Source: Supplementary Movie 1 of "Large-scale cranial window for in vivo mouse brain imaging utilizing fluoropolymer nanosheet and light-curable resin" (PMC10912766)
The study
The authors replace part of the mouse skull with a large window made of a thin fluoropolymer nanosheet (about 130 nm) laid on the exposed brain surface and covered with a light-cured resin (the NIRE method). They test how well the living brain can be imaged through it by two-photon microscopy.

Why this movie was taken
It tests the window for calcium imaging over a wide area in an awake, head-fixed mouse. An adult wild-type C57BL/6J mouse was injected with AAV-DJ-syn-jGCaMP7f so that neurons in layer 2/3 of the cortex express the calcium sensor jGCaMP7f (shown in grey, brighter when intracellular calcium rises). The region is in the primary somatosensory cortex. Single panel, about 2.1 mm × 2.1 mm, two-photon excitation at 960 nm, ×4/0.28 NA air objective, acquired at 3.8 frames per second for about 5 min. No stimulus is described for this recording. The clock is at top left; scale bar 500 µm.

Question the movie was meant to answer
Can calcium signals of individual neurons be followed across a wide field through this window in an awake mouse, and how do they vary over time and place?

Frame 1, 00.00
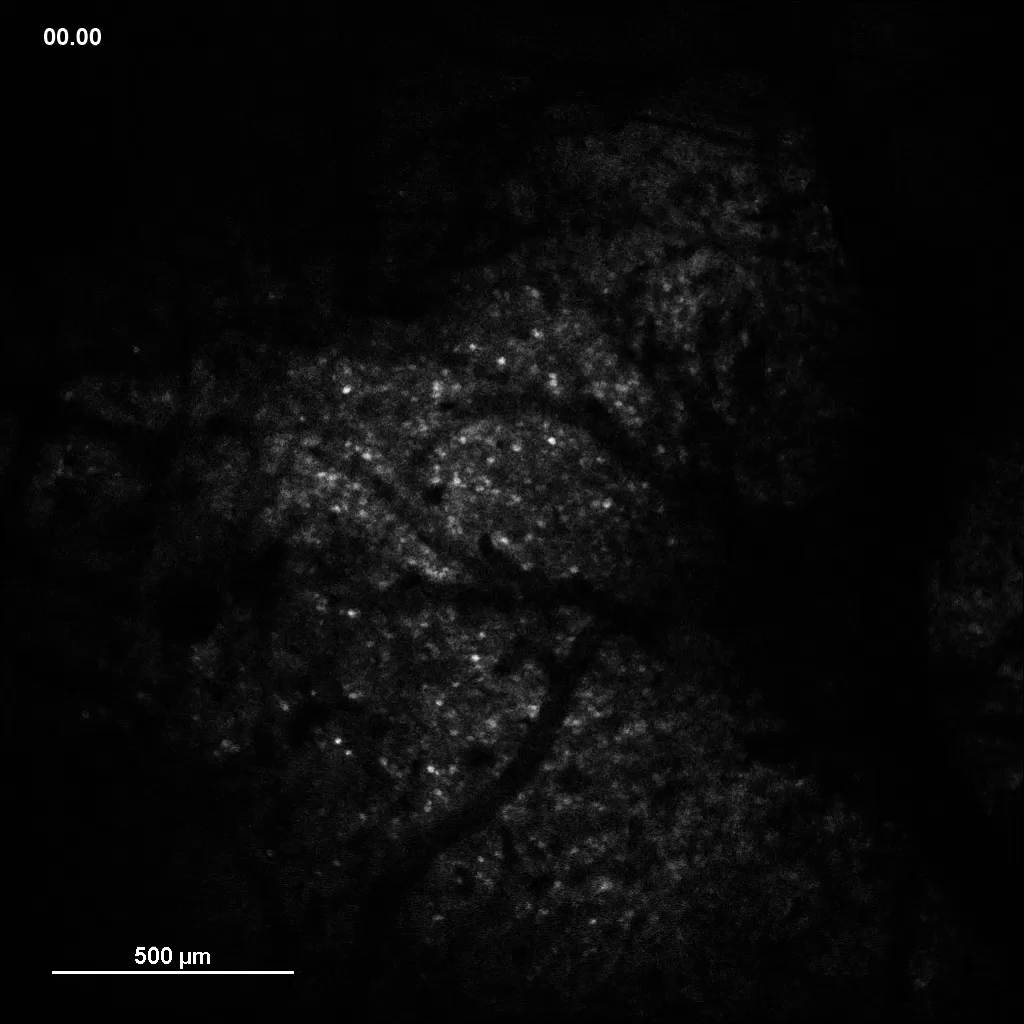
Layer 2/3 neurons of the awake mouse's primary somatosensory cortex are being read out through jGCaMP7f, a calmodulin-based sensor in their cytoplasm. When one of these cells fires, voltage-gated channels admit calcium, the sensor binds it and brightens, and fluorescence fades as pumps and exchangers clear the ion and the sensor lets it go. In another preparation the fade halves in about 0.3 s (PMC10060165); how fast it is in this tissue has to be seen. The synapsin promoter drives expression in neurons generally, so the population probably includes excitatory pyramidal cells and some inhibitory interneurons. These neurons combine thalamic input with local and long-range cortical input, and in other awake recordings they fire sparsely, with activity that shifts with movement and arousal. The movie asks whether such ongoing activity, without a described stimulus, can be followed cell by cell over 2 mm.

At the start, a scattered minority of somata, each roughly 10–15 µm across, stand out from many dimmer neighbours and a hazy neuropil of labelled dendrites and axons. This fits sparse activity, but one frame cannot separate a firing neuron from one with more sensor or higher resting calcium. Unlabelled blood vessels, probably mostly at the pial surface, cut dark branching bands through the tissue by blocking light. The dim periphery probably reflects uneven viral expression, vessel shadow or cortical curvature, so it should not be read as silent cortex.

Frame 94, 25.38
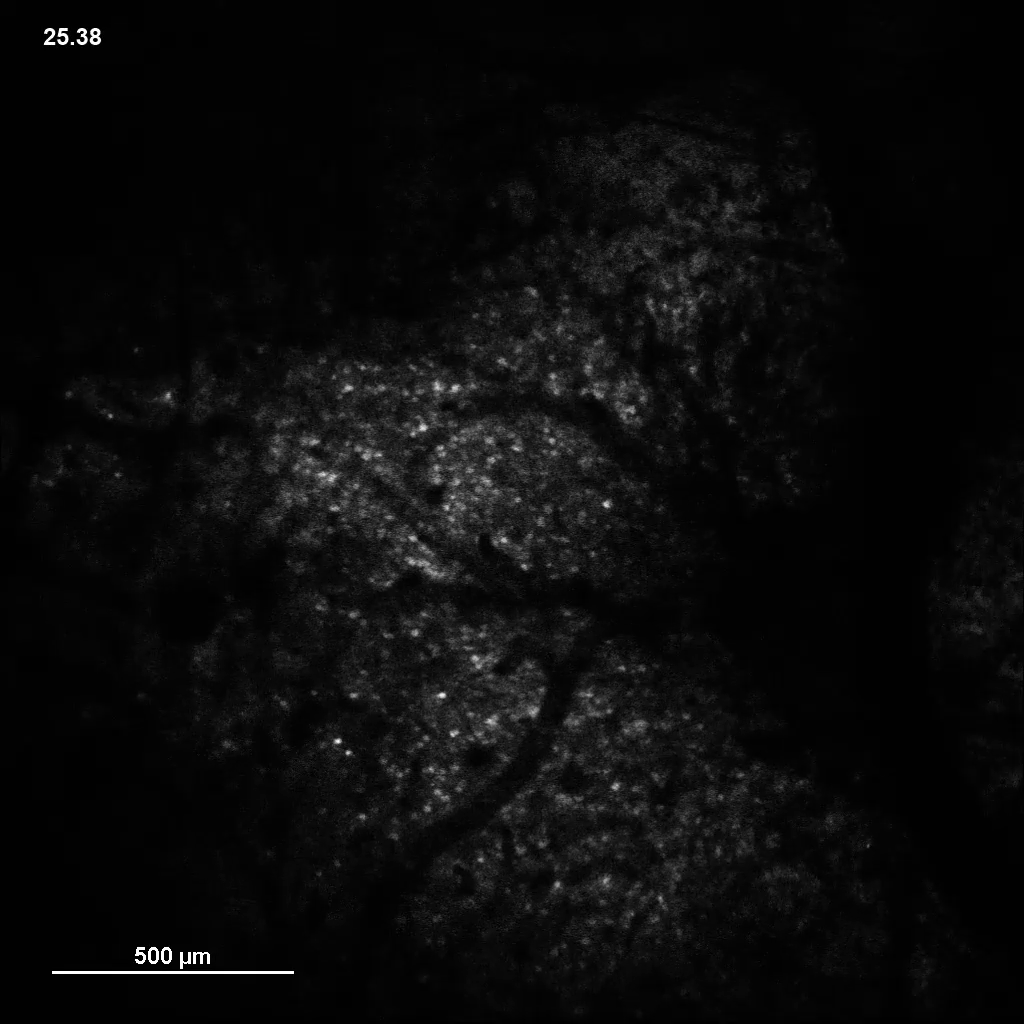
Layer 2/3 passes through two population bouts. One begins near 8 s and the other near 22–23 s; in each, about a quarter of the somata that can be followed gain signal within six seconds, and the neuropil haze brightens by roughly 5–15% on both sides of the central vessel. Cell bodies and processes rising together over a millimetre suggest shared drive. In mouse barrel cortex, running onset engages about 30% of layer 2/3 neurons (PMC6565743), so movement or arousal is a likely cause, but behaviour is not shown. The lower descending vessel also looks about a tenth broader for a few seconds at each onset, which locomotion-linked dilation (PMC7556878) or a small brain movement could produce. Some somata drop abruptly together near 21–22 s, where a depth shift is the better explanation.

Within the bouts cells keep their own timing. A soma below the central vessel climbs from about 12 to 19 s and is already fading at 25 s, while one inside the arched vessel flares at 15–17 s and sinks smoothly. Quick rises and smooth falls fit calcium entering during spiking and then being cleared, which partly resolves the opening ambiguity. The falls are slow, typically about 5 s to halve, so brightness outlasts firing. In a close pair toward the lower left, one cell stays bright while its partner fades almost to background by 21 s and flares again by 25 s.

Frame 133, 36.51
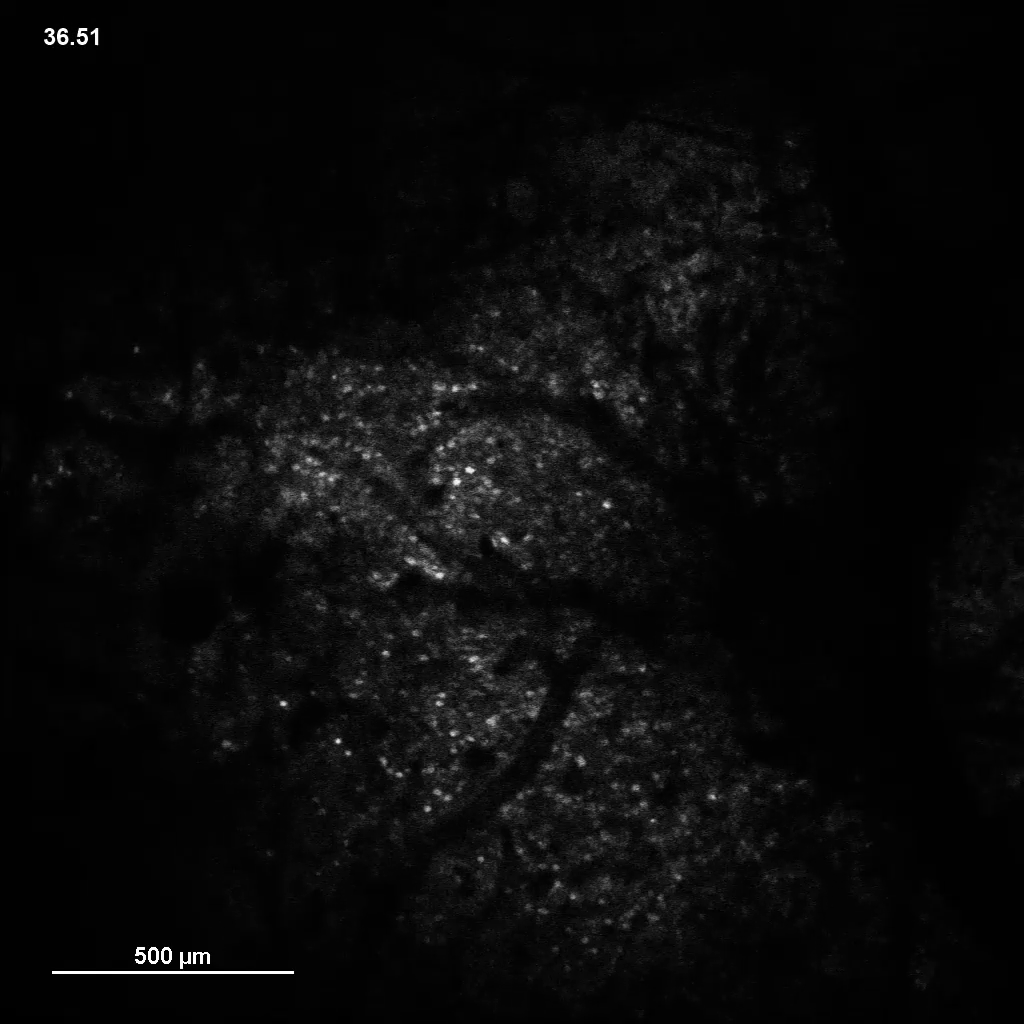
Layer 2/3 stays more active than before the bout that began near 22 s, and several cells now fire again on top of signal that has not yet cleared. Inside the arched vessel, one soma brightens from about 31 s and a neighbour roughly 37 µm away from about 33.5 s, so both stand out strongly by 36.5 s. The field as a whole rises only slightly near 33–34 s, far less than these two, so calcium entry during spiking explains their gain better than a focal shift. The neighbours may share local excitatory input, but their staggered onsets could also be chance.

Farther out, a soma near the lower-left pair brightens in two steps, at about 27–30 s and again at 33–36.5 s, which suggests two bursts of spikes, with calcium from the first not fully cleared before the second. The cell below the central vessel that stood out at 25 s keeps fading smoothly, without a new rise, as calcium is cleared. The lower-left pair differs within itself: one member stays bright, while the other sags by 31 s and recovers by 33 s, so only the first is still hard to tell from a cell with a high baseline.

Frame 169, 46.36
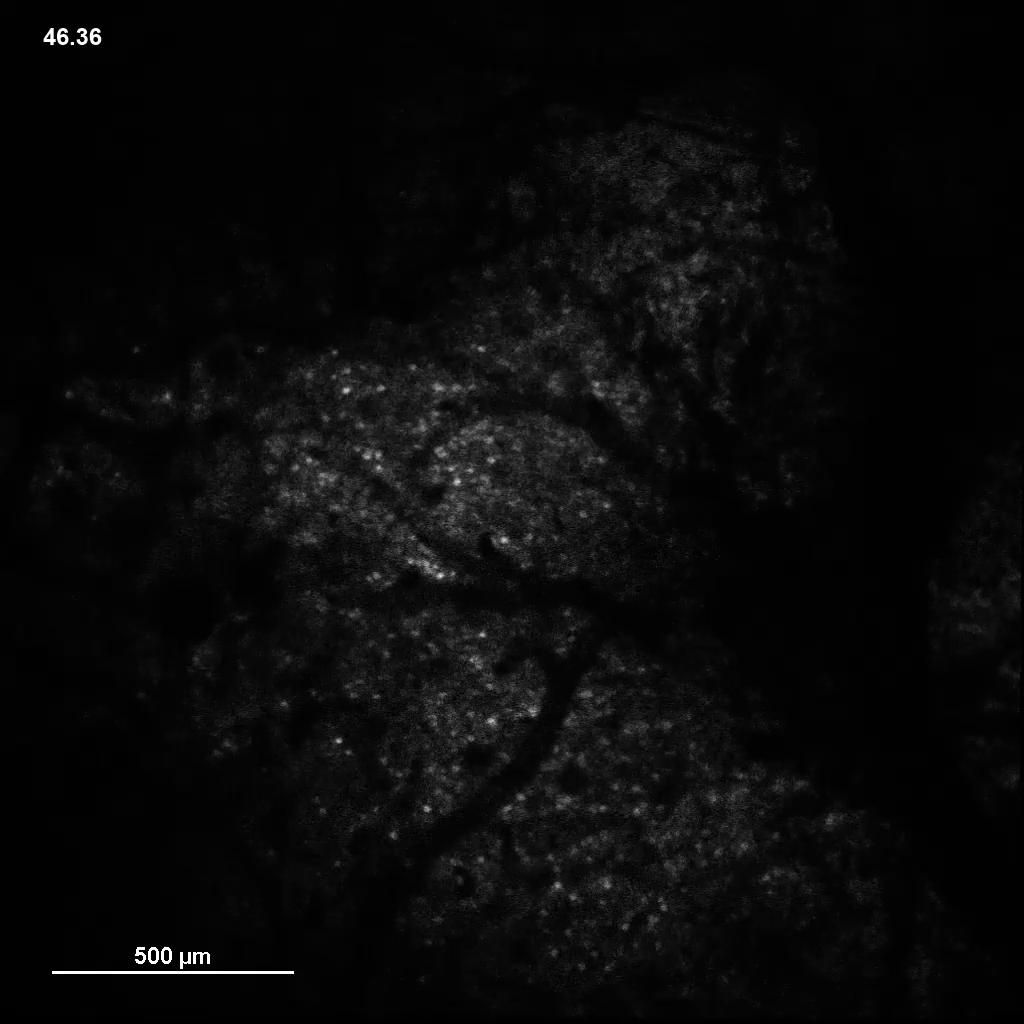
The two layer 2/3 neighbours inside the arched vessel separate as their calcium is cleared at different rates. The later-starting one falls faster and has lost most of its gain by 46 s, while the other declines by about a third and stays visible. Their overlap therefore need not mean a lasting shared drive. A soma on the far side of that enclosed patch fades smoothly after 36 s, while between about 41 and 44 s several somata at and left of the arch brighten together on top of a brief field-wide gain, so shared input probably reaches part of the population again.

The lower-left pair diverges: one member stays bright, and the other slides down by about a third over the same seconds, making a fixed high baseline unlikely for that second cell.

From about 44 to 46 s many somata below the central vessel dim together within a couple of seconds, faster than single cells usually fade here. The descending vessel also looks about a tenth broader over these seconds. Brain movement, or vessel dilation deepening its shadow, therefore explains this joint loss better than reduced firing.

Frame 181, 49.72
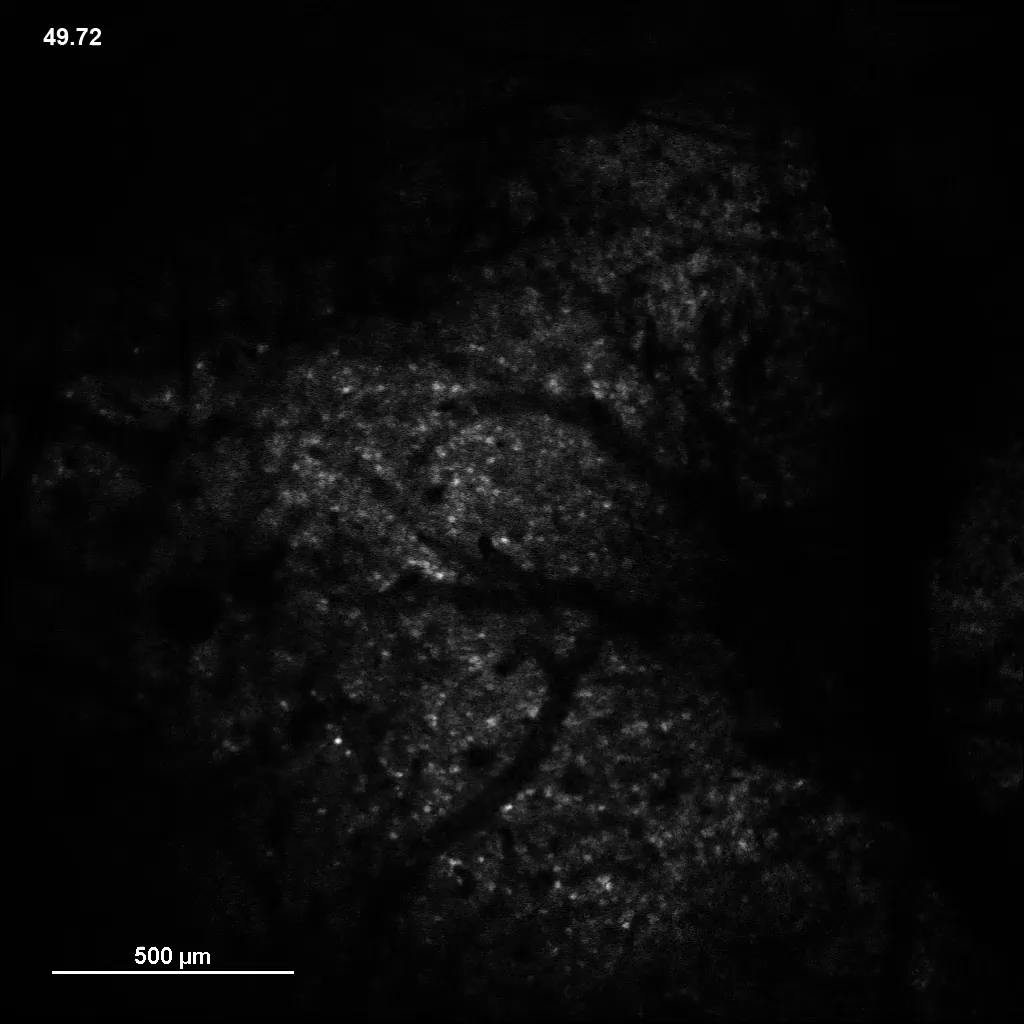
A new population bout begins in layer 2/3. From about 46–47 s the neuropil and many somata brighten progressively rather than in a step, and by 49.7 s the tissue below the central vessel has gained close to a fifth. Few cells lose signal at the same time, whereas refocusing should swap some cells out as others come in, so calcium entry across much of the field is the better explanation. Arousal or movement could supply the shared drive, though neither is recorded. The descending vessel, broad at 46 s, narrows by only a few per cent over about three seconds, so its change fits either the end of a dilation or slow settling of the brain.

Single cells climb over the same seconds. A soma beside the lower descending vessel roughly doubles its signal between 46 and 49.7 s, and a curved labelled rim beside a small ring-like vessel appears by 47–48 s and keeps brightening, probably a cell or process filling with calcium. The brighter member of the lower-left pair regains the signal it lost during the joint dimming at 44–46 s, while its partner hardly changes.

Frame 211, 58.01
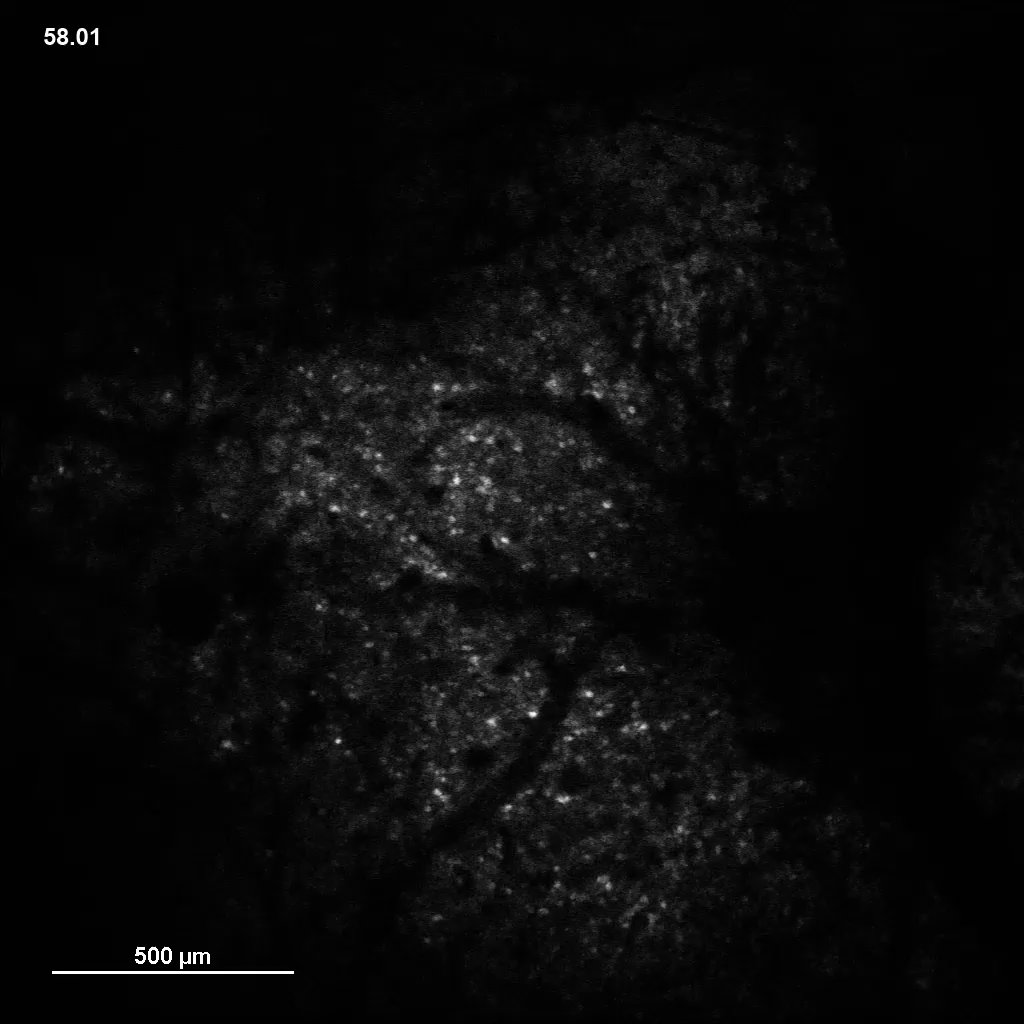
The layer 2/3 bout peaks near 51–52 s on both sides of the central vessel and then decays through 58 s. Signal rises above the level of 46 s by about 15–20% in the central tissue and by a smaller amount at the dim far edges, so the drive reaches well beyond the brightest region. The gain spreads over many cells with few simultaneous losses, which favours shared activation, perhaps from arousal or movement, over refocusing.

Individual time courses show how long the drive lasts in each cell. On the far side of the arched patch, a soma that had begun to brighten by 50.8 s peaks near 53–54 s and has lost about a third of its gain by 58 s. A soma against the descending vessel starts later, at about 51–52 s, and is still climbing at 57 s, long after the field has begun to fade, so its continued rise probably needs further spikes to bring in more calcium.

The brighter lower-left cell loses less than a fifth of its signal and its partner more, which fits calcium clearance after the bout in both cells.

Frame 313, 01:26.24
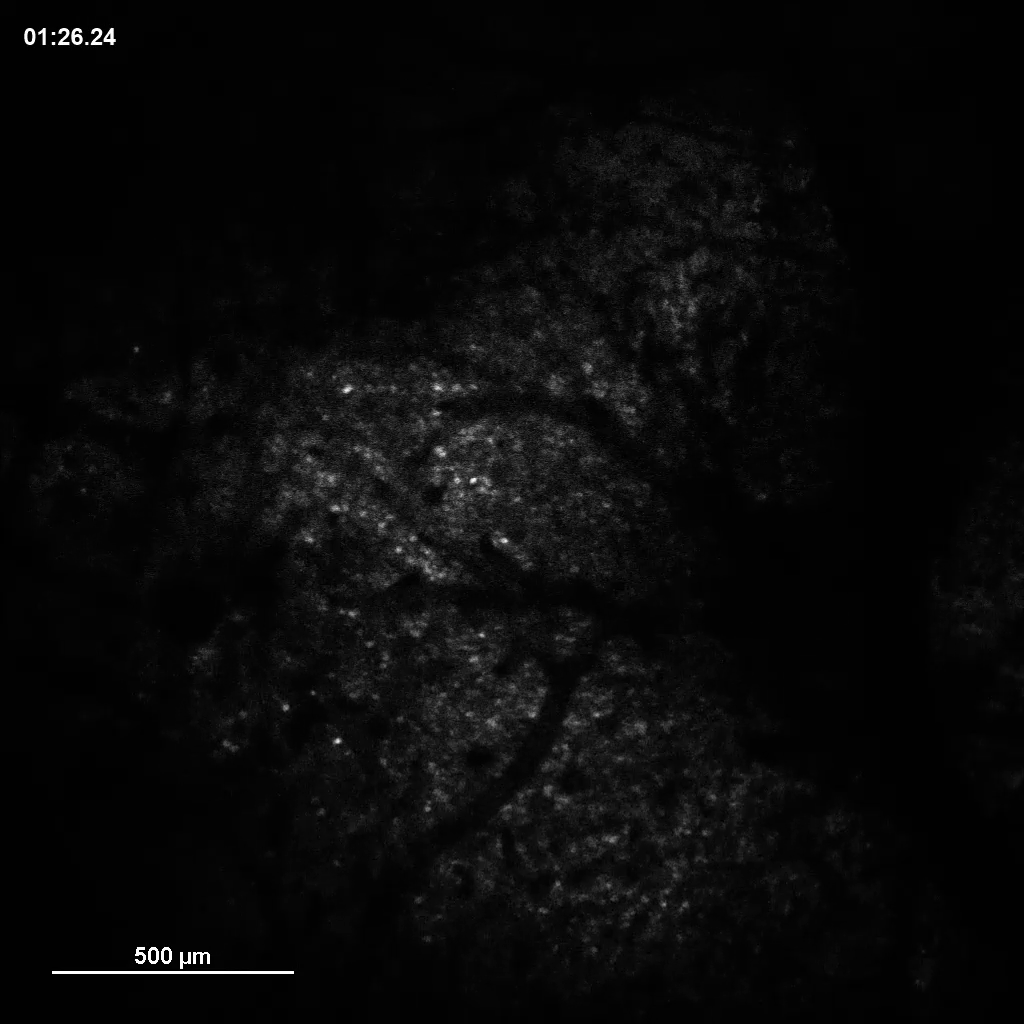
Layer 2/3 settles from the bout of 47–52 s into sparse activity, as calcium is cleared cell by cell over tens of seconds and fewer new bursts replace it. Many somata around the descending vessel dim by 86 s, but gradually and with few abrupt losses, so waning drive explains this better than a depth shift. The soma on the far side of the arched patch, which had weakened by 58 s, flares again at 60–63 s and then declines smoothly to near background by 82–86 s, so it probably fired a second spike train. The lower-left pair's weaker member restarts at about 60 s and is nearly lost by 72–75 s, while its partner rises and falls a little every few seconds without going dark.

Other neurons gain signal as these fade. A soma near the lower-left pair is bright at several points from 67 s and strongest near 82 s. At the arch's left end one cell brightens in steps, near 70, 81 and 86 s, and inside the arch another jumps at 84–86 s to become the most prominent. These local rises, set against the falling background, mark calcium entry in single cells and cannot come from bleaching.

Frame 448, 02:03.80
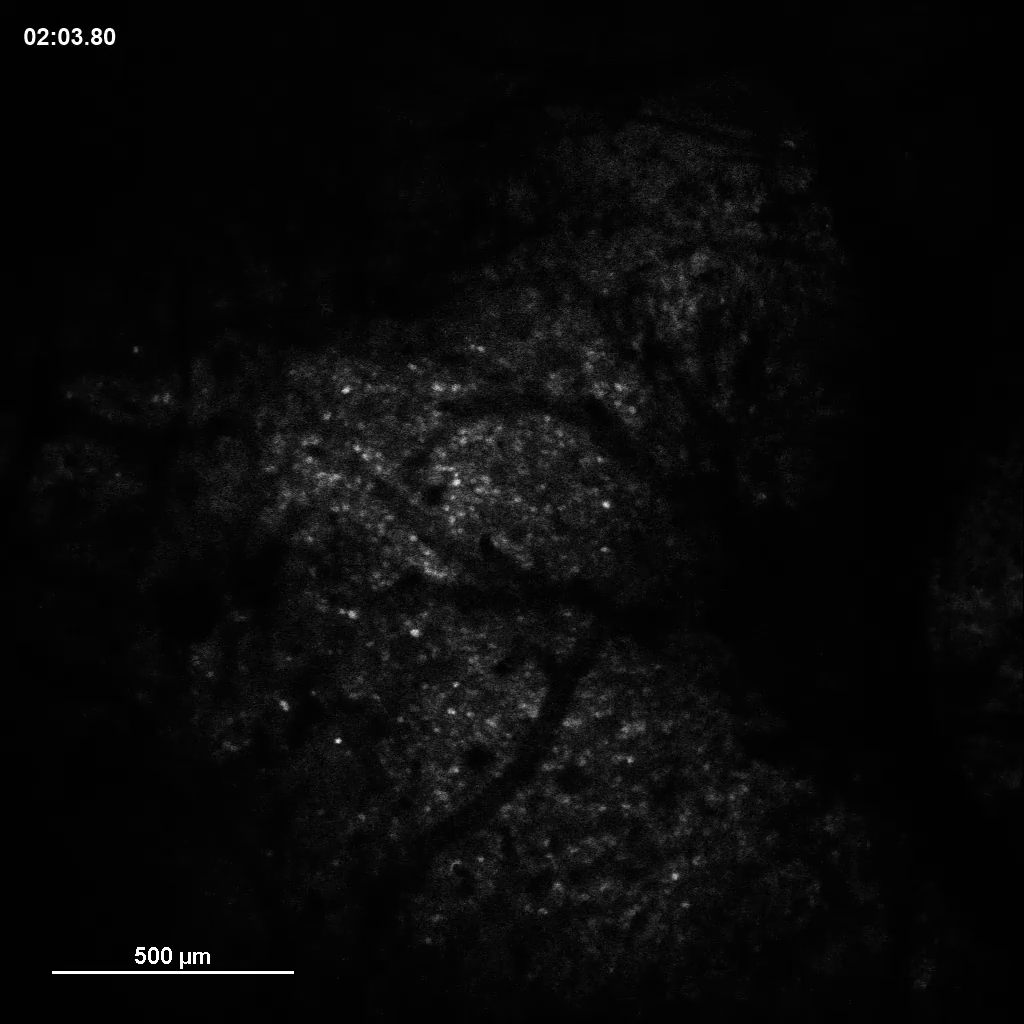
Layer 2/3 is in a quiet phase: old leaders fade and others start up separately, probably as each cell's synaptic input carries it above or below spike threshold. The inner arch cell that dominated at 86 s loses most of its signal by 98 s, while one at the arch's left end peaks just after it, near 89 s, and takes until about 117 s to fade. Near 105–109 s the tissue above the central vessel, inside and around the arch, brightens together by about a tenth, whereas the tissue just below the vessel hardly changes. Drive shared within part of the field could do this, although the descending vessel also broadens briefly, so a small movement or tilt may contribute.

Across the arched patch, a soma fires in separate bursts, brightening at 94–98, 109–113 and 120–124 s, with calcium partly cleared between them. Below the central vessel, two cells visible at 105 s are prominent at 124 s, without a shared onset with that cell. One isolated lower-left cell stays bright throughout with small repeated rises, which fits frequent firing on a high baseline.

